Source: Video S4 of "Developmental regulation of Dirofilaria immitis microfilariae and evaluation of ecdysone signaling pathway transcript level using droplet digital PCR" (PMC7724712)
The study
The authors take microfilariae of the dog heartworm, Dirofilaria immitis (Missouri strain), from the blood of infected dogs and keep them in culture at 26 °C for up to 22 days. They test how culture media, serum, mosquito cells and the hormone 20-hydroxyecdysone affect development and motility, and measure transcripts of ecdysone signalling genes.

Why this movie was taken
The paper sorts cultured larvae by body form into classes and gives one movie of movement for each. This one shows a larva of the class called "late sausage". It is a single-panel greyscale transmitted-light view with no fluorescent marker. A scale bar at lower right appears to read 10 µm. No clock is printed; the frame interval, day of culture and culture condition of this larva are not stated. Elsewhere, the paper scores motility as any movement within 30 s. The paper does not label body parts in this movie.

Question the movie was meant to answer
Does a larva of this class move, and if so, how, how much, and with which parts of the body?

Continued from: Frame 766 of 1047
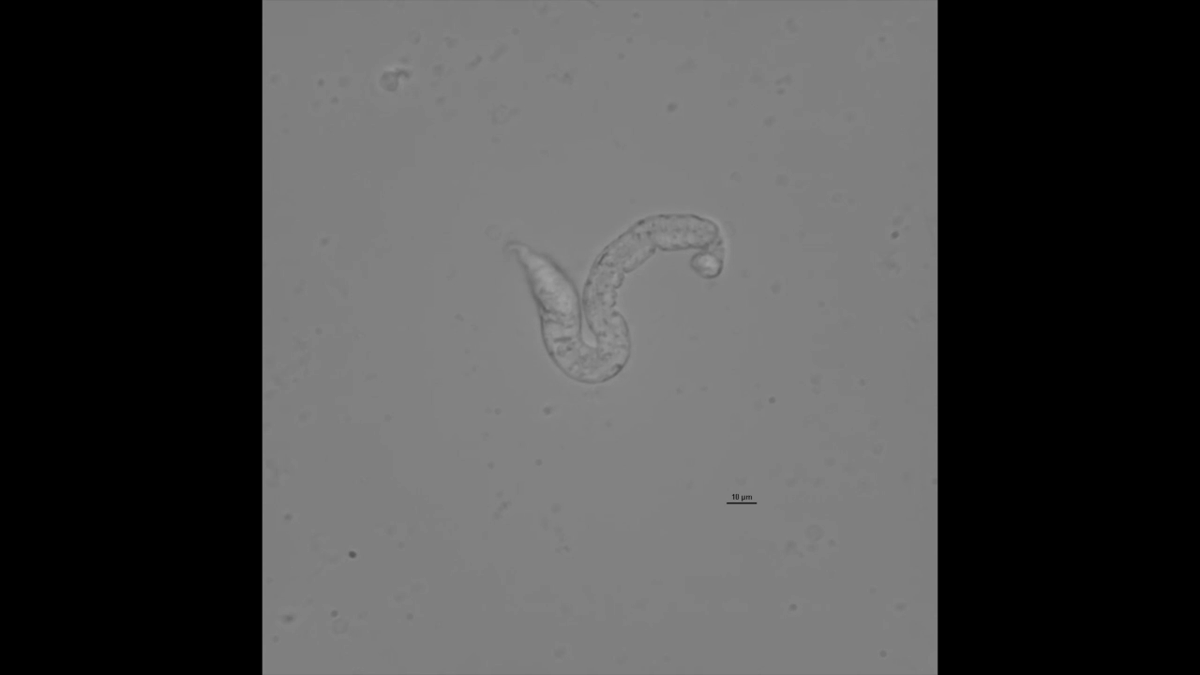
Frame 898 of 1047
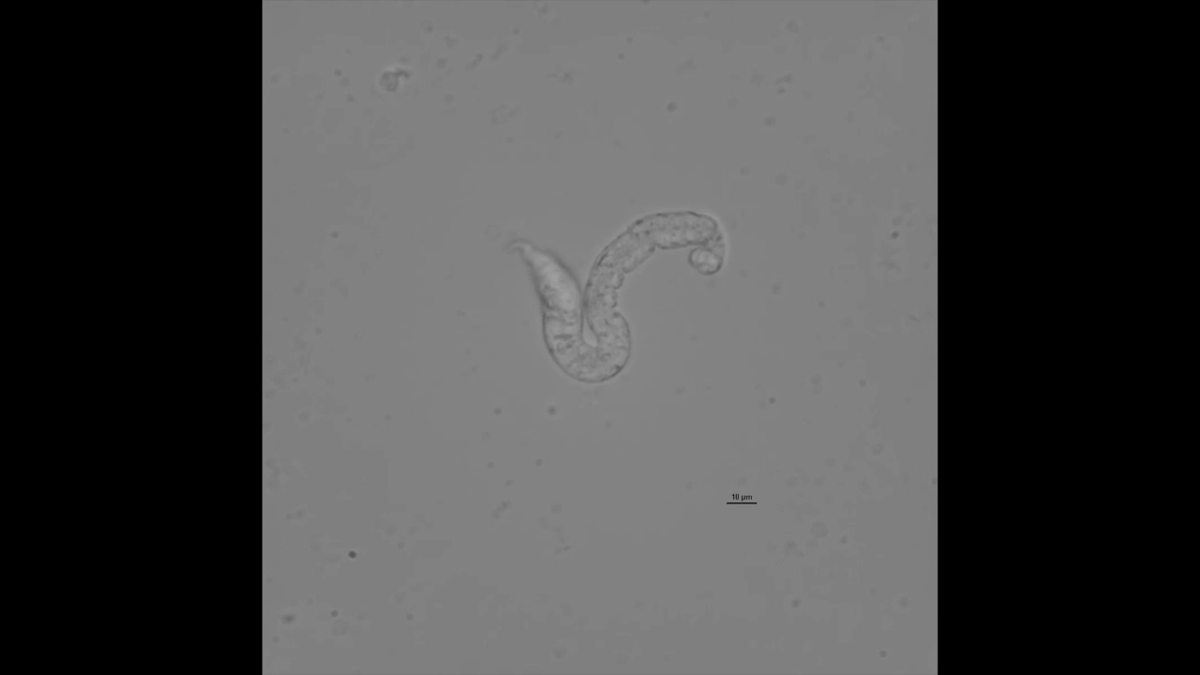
The larva keeps rocking its rear limb, with one sustained stroke among the smaller ones. The limb near its tip swings in by about 3 µm, stays against or close to the mid-body for several camera images, and then opens again; a briefer inward swing of about 1.5–2 µm follows. It ends less than a micrometre from where it began. Inner-side muscle behind the fold probably held its tension for longer in the first stroke, although friction against the mid-body or the substrate could delay its return.

As the sustained stroke starts, the hooked, probable head end lifts about 2 µm away from the fold, then settles back while the rear limb is still in. The front therefore relaxes before the rear. Later the head end alone swings outward by about 1 µm, with little movement of the arch, so the hook can also open slightly by itself. These differences favour partly independent muscle activity along the body over simple passive coupling.

The fold holds, and the larva gains no ground.

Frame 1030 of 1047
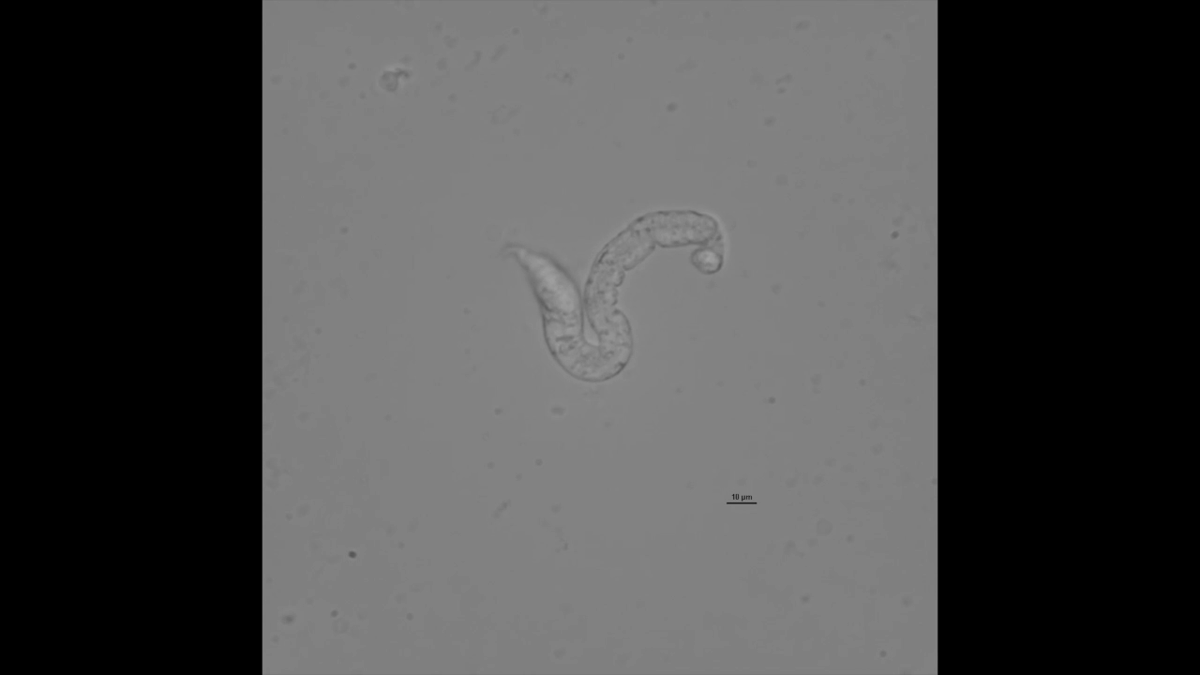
The larva rocks its rear limb repeatedly and once uncurls its front half strongly. The rear limb makes at least five inward strokes of roughly 2–3 µm and reopens each time, ending within about half a micrometre of its starting position. Inner-side muscle probably shortens and releases in turn, helped by pressure and cuticle elasticity on the way out.

In front of the fold, the hooked, probable head end swings outward and lifts by about 4 µm while the arch straightens, turning the head by more than 10°; it then falls back over several camera images. The rear limb swings in during this lift, as expected if muscle along one body side shortens in both halves at once. Other strokes come with hardly any front movement, and one of those closes the fold by about 7°, so the rear can also act nearly alone.

The spike darkens, blurs and sharpens as the limb moves, so tilt or roll changes its appearance and its shape cannot show how flexible it is.

Near the movie's end, the larva is clearly motile but restricted: it makes small, irregular bends, more often toward the tail, with no travelling wave or progress.

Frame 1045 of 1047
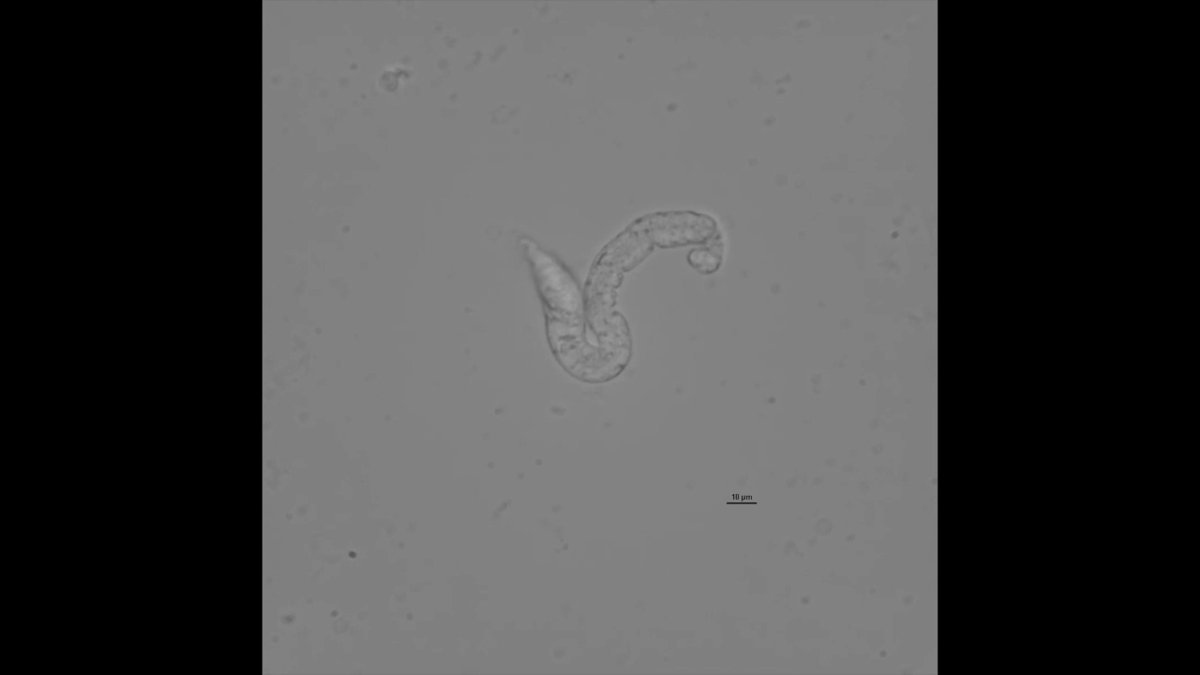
The larva makes another quick inward stroke of its rear limb. After barely moving at first, the limb near its tapered end swings about 2.5–3 µm toward the mid-body within one or two camera images and then stays there, with the fold closed by about 3–5°. The fold itself stays in place while the cleft narrows until the limb meets or nearly meets the mid-body. Inner-side muscle probably shortened and is keeping some tension, although contact with the mid-body could limit the stroke and help hold it.

The spike shortens and blurs just before the stroke and is curved again afterwards, so it probably tilts or rolls; this exaggerates how far the very tip seems to move.

As the stroke ends, the whole front half has shifted about half a micrometre toward the rear limb, and the probable head end looks flatter, which could be slight tucking or rolling. The larva therefore remains motile to the end of the movie, but its small, irregular bends never become locomotion.

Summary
The larva shows the short, stout form of a first-stage heartworm larva remodelling itself before its first moult. It probably bends by longitudinal body-wall muscle working against internal pressure and an elastic cuticle. No clock is printed, so times are frame numbers.

It holds an S throughout, and the mid-body fold shifts by little more than a micrometre. From the first frames the rear limb rocks toward and away from the mid-body, usually by 1–4 µm and irregularly, with about 20 inward strokes of a micrometre or more. The largest, of about 4–6 µm, come near frames 560, 681 and 719; the last, near 1041, is about 2.5–3 µm. The front half also bends from early on: the probable head end lifts or dips by about 2–4 µm near frames 19, 293–307, 513, 633, 669 and 951.

Between about frames 300 and 635 both limbs also lean a few micrometres the same way, a pivot of roughly 5° about the fold that partly reverses near the end. Stuck debris stays still, so this is the larva and not the stage, but not every shift is a bend.

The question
Yes, this late sausage larva moves, but weakly. It rocks its tapered, probable rear limb about the mid-body fold, and lifts, dips or opens its hooked front half less often. Many rear strokes coincide with uncurling of the front; others occur almost alone (frames 560 and 979). It makes no travelling bend and gains no ground. In the paper's sausage movie, by contrast, one larva sweeps tens of micrometres across the field while a curled neighbour mostly stays in place.

The movie answers clearly whether this larva moves and where movement is greatest. It answers "how" only partly: muscle is inferred, and head and tail are identified from shape alone. "How much" is partial too, because without a frame interval neither stroke rate nor the 30-second score can be derived. One larva cannot represent its class.

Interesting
1. Fold closing often coincides with opening of the forward arch, without a visible delay. In an S-shaped body both follow from shortening the same body side, so that side's muscle may act along its length at once, which would give rocking and not a travelling wave. I am fairly sure of the coincidence and less sure of the cause: the fold's motion could push the front passively, and strokes of one half alone show the link is loose. Calcium imaging of muscle in timed movies would test this.

2. The fold persists through every stroke. It could reflect sustained muscle tone, a set in the cuticle, or sticking to the substrate. I am sure it persists but cannot choose between causes. A muscle relaxant should open a tone-held fold; flow or a fine probe would reveal sticking.

3. The inner wall in front of the fold is creased and scalloped from frame 1 to the end. The cuticle may buckle where the body is shortened, or begin to loosen before the moult. Buckling seems likelier, with low confidence. Creases should vanish on straightening if they are buckles; electron microscopy would show a separating cuticle.

